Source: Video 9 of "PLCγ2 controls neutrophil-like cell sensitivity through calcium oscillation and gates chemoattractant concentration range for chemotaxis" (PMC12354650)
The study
The authors use human neutrophil-like HL60 cells, control (CTL) or with the phospholipase PLCγ2 stably knocked down (plcg2kd), and compare their signalling and migration when given chemoattractants at different concentrations.

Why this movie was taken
It follows PI3K activity in live cells given a very low dose of the chemoattractant fMLP, 0.1 nM, added at the beginning of the movie (the supplement's numbering is inconsistent, so the dose could be 10 nM). Top row, a CTL cell; bottom row, a plcg2kd cell. Columns, left to right: PH-GFP (green), a sensor that binds the lipid PIP3 made by PI3K; a plasma membrane marker (red); transmitted light; and all merged. PH-GFP binding to PIP3 shows as green signal at the membrane rather than in the cytosol. Confocal microscopy on fibronectin-coated glass; the printed clocks run from 0 to about 3.1 min, about 2.5 s per frame. Scale bars 5 µm; the two rows are at different magnifications.

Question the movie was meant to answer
Where is the PIP3 sensor in each cell, does its distribution change over time after fMLP, and do the CTL and plcg2kd cells differ?

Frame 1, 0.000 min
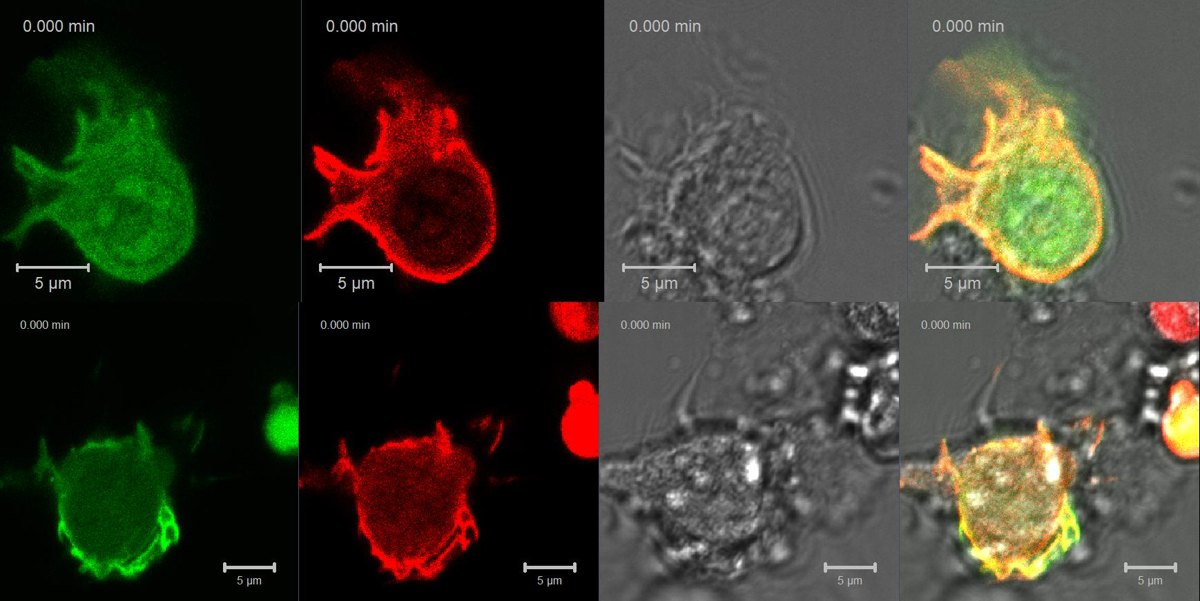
Neutrophils find bacteria by sensing formyl peptides such as fMLP. The receptor FPR1 activates Gi, and the released Gβγ, together with Ras, switches on PI3Kγ, which phosphorylates PIP2 in the plasma membrane to PIP3. PIP3 recruits PH-domain proteins that help drive Rac and actin assembly, so it normally marks protruding fronts, and phosphatases such as PTEN and SHIP1 remove it. PLCγ2 cleaves the same PIP2 into IP3 and DAG, so losing it could alter PI3K output through substrate supply or downstream calcium and DAG signals. The experiment asks whether a trace of fMLP shifts PH-GFP onto the membrane, and whether PLCγ2 matters.

As fMLP is added, the two cells already differ. The CTL cell has little PIP3 over most of its surface: PH-GFP fills the cytosol and nuclear region, while the membrane marker outlines a sharp rim and several protrusions where the sensor is only modestly brighter. The plcg2kd cell holds PH-GFP at its edge, most strongly along one ruffled side, with a dimmer interior. Folded membrane raises both signals there, but the sensor exceeds the marker relative to the opposite edge, suggesting genuine, polarized PIP3. This probably reflects basal PI3K activity, though one cell per genotype cannot establish that.

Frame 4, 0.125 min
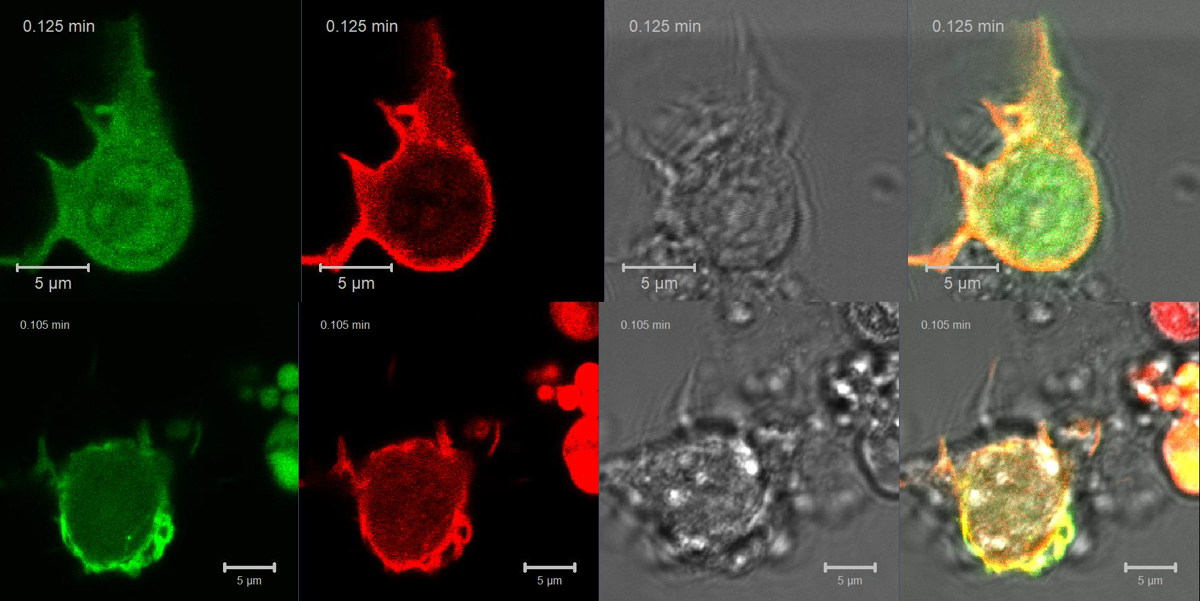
The plcg2kd cell is probably receiving fMLP now, yet it does not gain PIP3 within the next 4 s. Its transmitted-light scan is torn into bands at 0.035 min, and in a companion movie with dye-marked fMLP the same banding coincides with the dye filling the field in the second frame. The cell keeps PH-GFP at its ruffled side: the folds rearrange and draw slightly closer to the body, and the average rim stays about twice as bright as the dim interior. This is a persistent polarized pool rather than a new response.

The CTL cell is jolted at the same moment, with a weaker jitter at 0.042 min, so its stimulus may also have arrived. It remodels its surface within about 7 s without clear recruitment of PH-GFP. The diffuse veil at one end is replaced by a tapered extension, while membrane fills in between the side protrusions, one of which shortens as another reaches outward. PH-GFP still fills the cytosol and nuclear region and shows no new rim exceeding the membrane marker. These shape changes therefore do not need a large rise in PIP3; basal actin turnover and contraction probably drive them, although fluid flow could also pull on the extensions. In the companion PH-GFP movie, thought to be the other fMLP dose, a CTL cell's rim is clearly brighter within about 5 s of a similar disturbance and keeps rising, so such a response would be detectable here.

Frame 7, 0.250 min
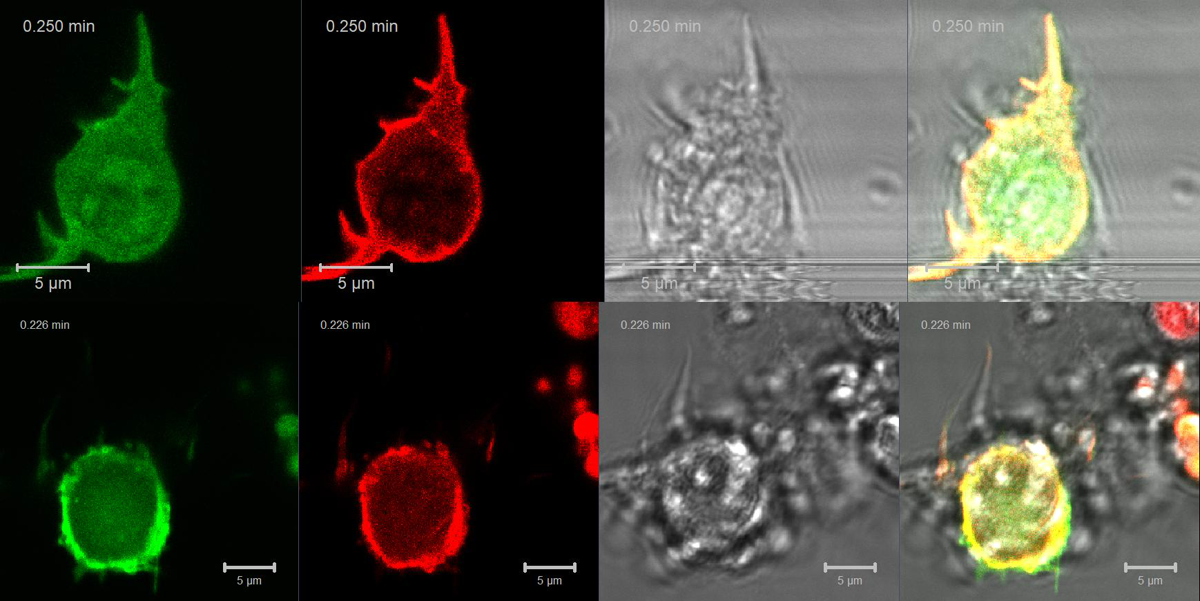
The plcg2kd cell rounds up and thickens its edge about 11 s after the likely fMLP addition, but this is not clearly a spread of PIP3. PH-GFP brightens around most of the circumference, including the side that was weak before, mostly in the last step. The interior brightens as well, by about a third, and the membrane marker also thickens at the rim, so the rim stays about twice as bright as the interior. Recruitment from the cytosol should instead have dimmed the interior. Sensor per marker remains highest along the old ruffled side and its adjoining flank, so the PIP3 pool is still polarized. A contracting cell that becomes taller, or a shifted focal plane, explains the change at least as well as new PI3K activity; nearby vesicles fade while thin fibres appear, which favours a change of plane.

The CTL cell still shows no such recruitment: PH-GFP stays in the cytosol and nuclear region while side protrusions retract into a smoother flank, the extension narrows and a short spike rises near the basal stalk. Its transmitted light flashes and tears at 0.250 min, more strongly than at 0.042 min, so the moment when fMLP reached this cell is less certain than for the plcg2kd cell.

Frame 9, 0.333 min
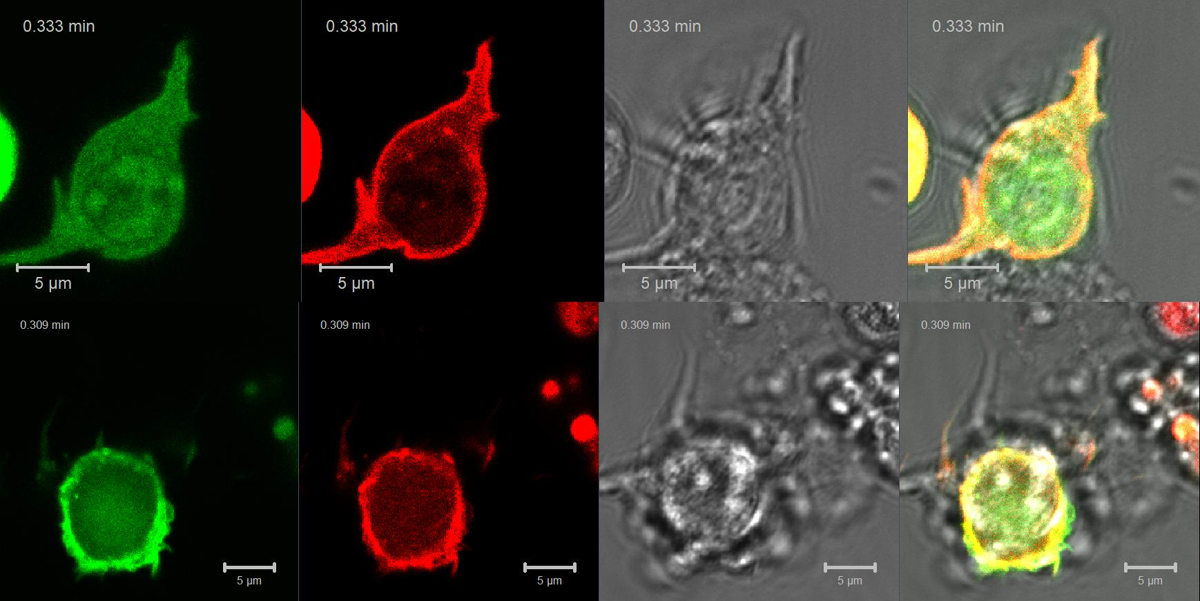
The plcg2kd cell keeps its thickened PH-GFP rim for about 5 s more, so the change was not a one-frame fluctuation. The rim now closes more evenly over the end that was thin, while the old ruffled side breaks into short spikes and folds still rich in sensor. The interior, however, has become about 50–60% brighter than it was before the change, mostly in the cell centre, whereas the marker there has not brightened. The marker rim has sharpened at least as much as the sensor rim. PH-GFP has therefore not visibly moved from cytosol to membrane: the section probably now samples more sensor-rich interior and more folded membrane, either because the cell has rounded up or because the plane has shifted. A modest PIP3 rise could be hidden within this, but only the original side clearly carries more sensor per marker than the interior.

The CTL cell again changes shape without recruiting PH-GFP, which stays in the cytosol and nuclear region. Its flank projections are lost, its long extension bends and shortens, and membrane webs the spike to its basal stalk, probably through cortical tension and actin remodelling. A round neighbour appears within one frame, too fast for crawling, so fluid flow probably carried it in and may also be bending the extension.

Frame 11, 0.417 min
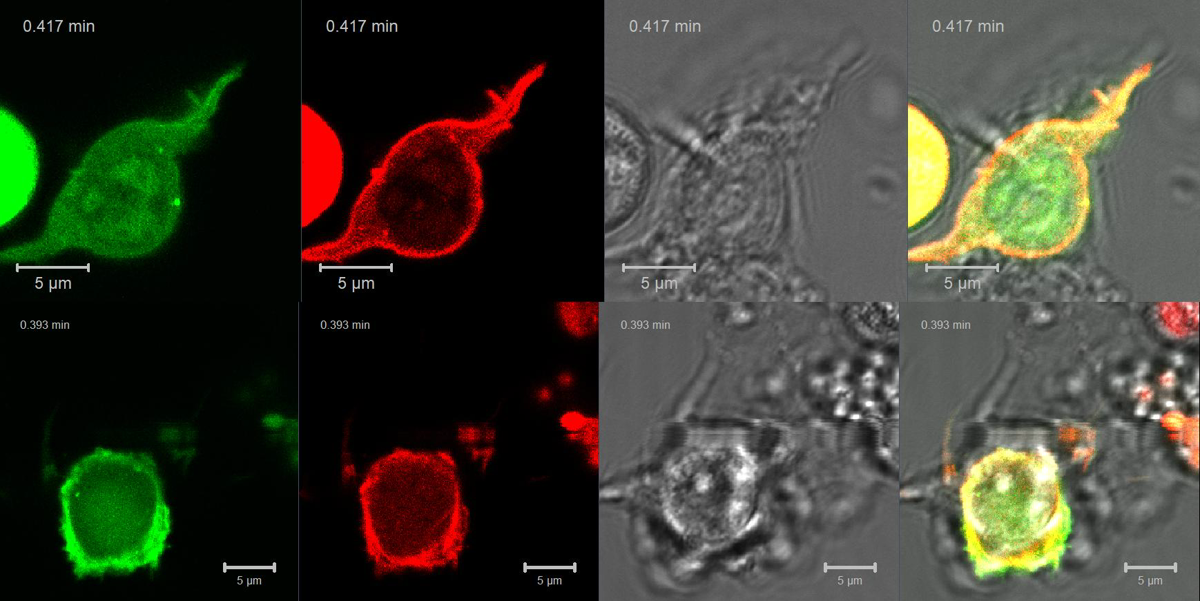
The CTL cell keeps changing shape with PIP3 still low over most of its surface. Its long extension swings outward and thins, leaving a short side branch, and the spike beside the basal stalk merges into a smooth, tapered flank. PH-GFP remains in the cytosol and nuclear region. The one new feature is a faint patch at the cell edge that sharpens over about 5 s into a small PH-GFP spot, without a matching bright spot of membrane marker. It could be a local PIP3 patch or a sensor-bearing vesicle, but is not a rim-wide response.

The plcg2kd cell keeps its bright sensor rim, now broader along the ruffled side; the membrane marker widens there too and the interior stays bright, so folding and the plane of section probably contribute. Around it, the scan tears briefly and vesicles jump together, indicating a mechanical or fluid disturbance. This is much weaker than the banding at 0.035 min, so it is more likely continued flow or mixing than the first arrival of fMLP, and the rim changes already seen need not have preceded the stimulus.

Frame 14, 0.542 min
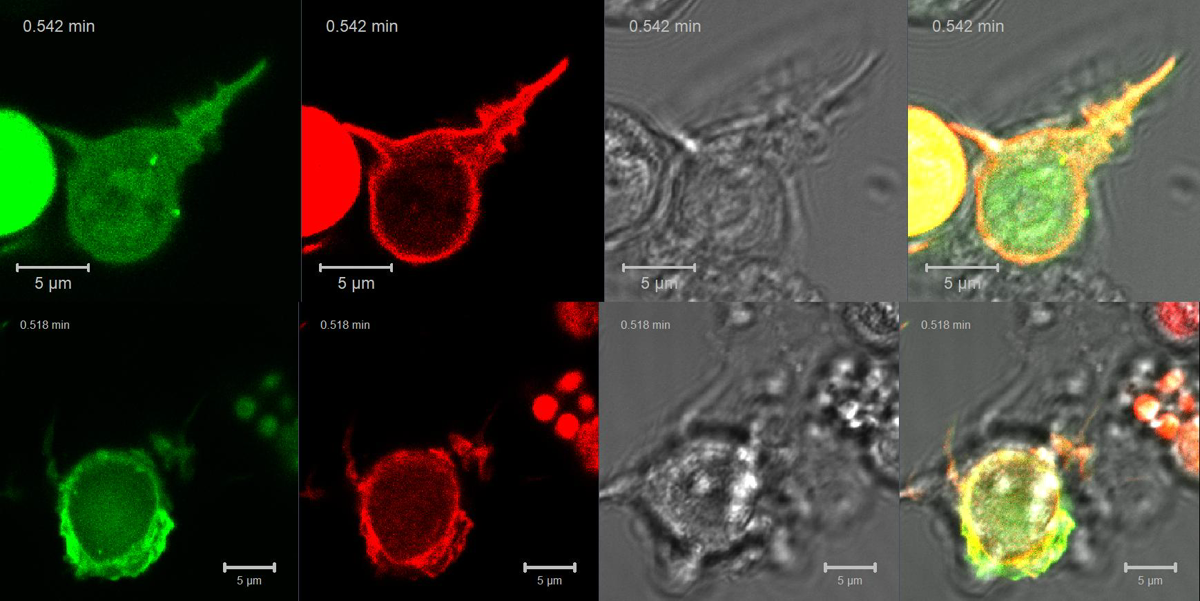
The CTL cell rounds up and reorganizes its attachments while PIP3 stays low over most of its surface. Its basal stalk leaves the section within about 3 s, leaving a membrane remnant, and a thin process then appears between the cell's opposite shoulder and the round neighbour. The long extension straightens and its base broadens into a spiky web. The stalk may have detached under cortical tension, but a focal shift could also hide it. PH-GFP still fills the cytosol and nuclear region. The edge spot persists, flickering, and a faint internal spot brightens near the extension's base; sensor-bearing vesicles now seem likelier than growing PIP3 patches at the cell surface.

The plcg2kd cell again shows its PIP3 most clearly on its ruffled side, where the compact border opens into loose folds richer in PH-GFP than in membrane marker. The opposite end thins in sensor while the interior dims only slightly and nearby vesicles sharpen, so height or focus is still changing and the thinner rim need not mean PIP3 was removed.

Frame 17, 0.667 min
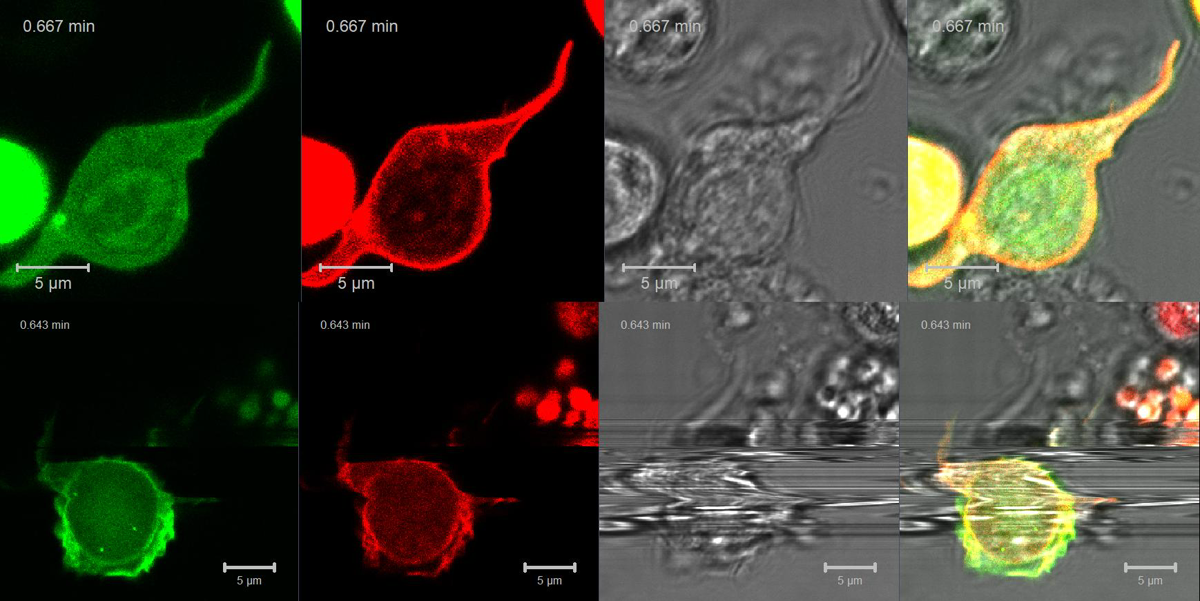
The CTL cell rebuilds its shape while PIP3 stays low. The thin process toward the round neighbour shrinks away within about 3 s, and a broad basal stalk then rejoins the body over the next 5 s, so my earlier suggestion that the stalk detached is less likely than it having left the focal plane. The spiky web along the extension smooths into a taut, curved tail, as expected if actin spikes collapse under cortical tension. PH-GFP still fills the cytosol, gaining no rim. The internal and edge spots fade in turn while a new one appears at the stalk junction, behaviour that favours mobile or out-of-focus vesicles over a stable PIP3 front.

The plcg2kd cell keeps PIP3 at its border, but its loose folds thin into short, sensor-rich spikes on both flanks. A strong scan tear crosses just as one shoulder appears drawn to a point, so that shape may be mechanical. The disturbance is nearly as strong as the one at 0.035 min; it could be mixing, a moved pipette or a further addition. The first event remains the likelier arrival of fMLP, because in the companion movie with dye-marked fMLP the stimulus fills the field in the second frame.

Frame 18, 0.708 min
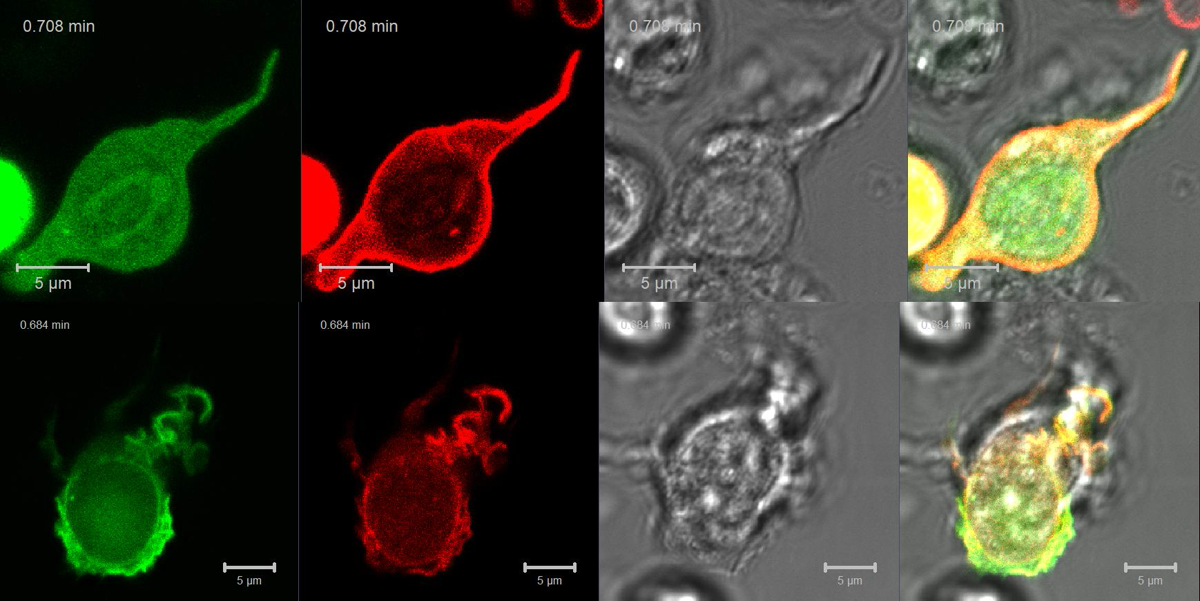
The plcg2kd cell suddenly shows long, curled membrane folds at the shoulder away from its PIP3-rich side. They span several micrometres and appear within about 2.5 s, whereas actin-driven protrusion usually manages a fraction of a micrometre per second, so growth alone is unlikely. The nearby vesicle cluster also vanishes and round neighbours enter the field, so flow or a focal jump probably displaced or exposed existing membrane. The folds carry PH-GFP at about cytosol level, with membrane marker relatively stronger there than along the old ruffles, so much of their signal may reflect stacked membrane. PIP3 enrichment remains clearest on that original side, while the rim near the folds is thin: polarity survives the disturbance. A second addition or mixing step cannot be excluded, but the sensor rim does not rise afterwards in this frame, and fMLP was probably already present.

The CTL cell still keeps PH-GFP in its cytosol and nuclear region, with no rim recruitment. The stalk-junction spot fades, again favouring a mobile or out-of-focus vesicle, while the stalk shortens to a blunt end and the flanks smooth, probably under cortical tension.

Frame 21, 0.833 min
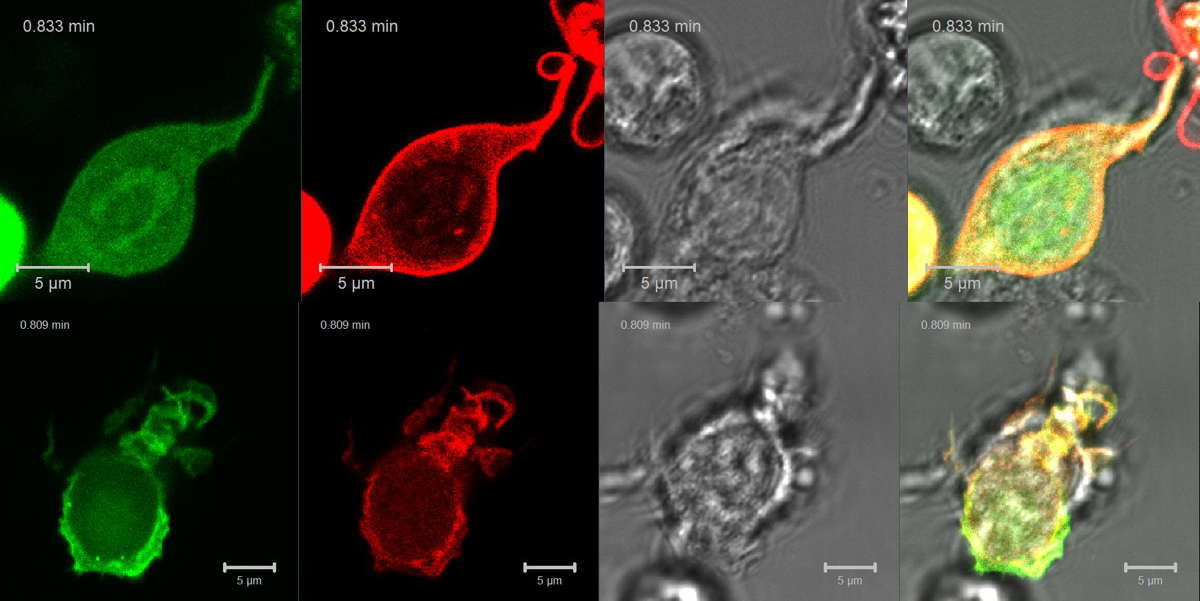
The plcg2kd cell keeps the membrane folds that appeared so suddenly, and over about 7 s they broaden into a stacked column joined to its shoulder. Their persistence favours attached, ruffled membrane over material drifting past; slower actin-driven folding may now be adding to it, though focus could also reveal more. PH-GFP and membrane marker rise together there, so stacking explains most of that signal. The sensor still exceeds the marker on the original side, where small PH-GFP spots form just inside the rim, possibly endocytic vesicles or fold tips. PIP3 polarity has neither reversed nor spread.

The CTL cell draws its basal stalk in progressively until only a tapered corner remains, consistent with contraction-driven retraction, although the stalk has left focus before. A neighbour trailing membrane loops arrives beside the long extension, which bends toward it while a short spike rises at its base and partly subsides. Despite this contact and remodelling, PH-GFP stays in the cytosol and nuclear region, so PIP3 has not detectably risen.

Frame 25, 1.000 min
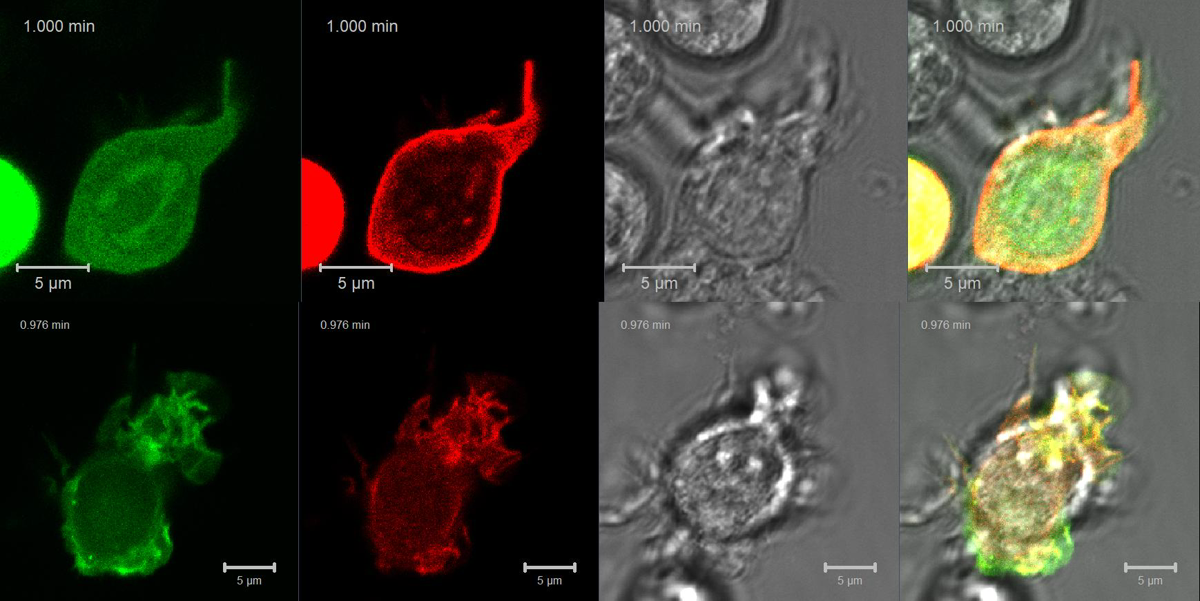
The CTL cell continues to round up and draw in its processes without raising PIP3 detectably. Its basal corner blunts steadily, and the long extension swings upright and shortens over a broadening base, consistent with cortical contraction. The looped neighbour leaves within about 5 s, probably carried by flow, and the extension remains, so it does not depend on that contact. Small folds then emerge along the flank beside the extension, suggesting local actin ruffling or membrane entering focus. PH-GFP stays in the cytosol and nuclear region, and the thin extension is richer in membrane marker than in sensor.

The plcg2kd cell splays its shoulder column into branched folds, mostly in the last 5 s, while its original PIP3-rich border loosens into a broader ruffled skirt. PH-GFP still exceeds the marker most clearly on the original side, but that side dims by about a quarter and its marker falls too, whereas the sensor in the shoulder folds holds steady as the marker there declines. The interior also dims, by about a fifth, without any gain at the rim as a whole. That is not the signature of recruitment to the membrane; a change of plane and some bleaching are likelier, with a gradual shift of PIP3 toward the shoulder possible.

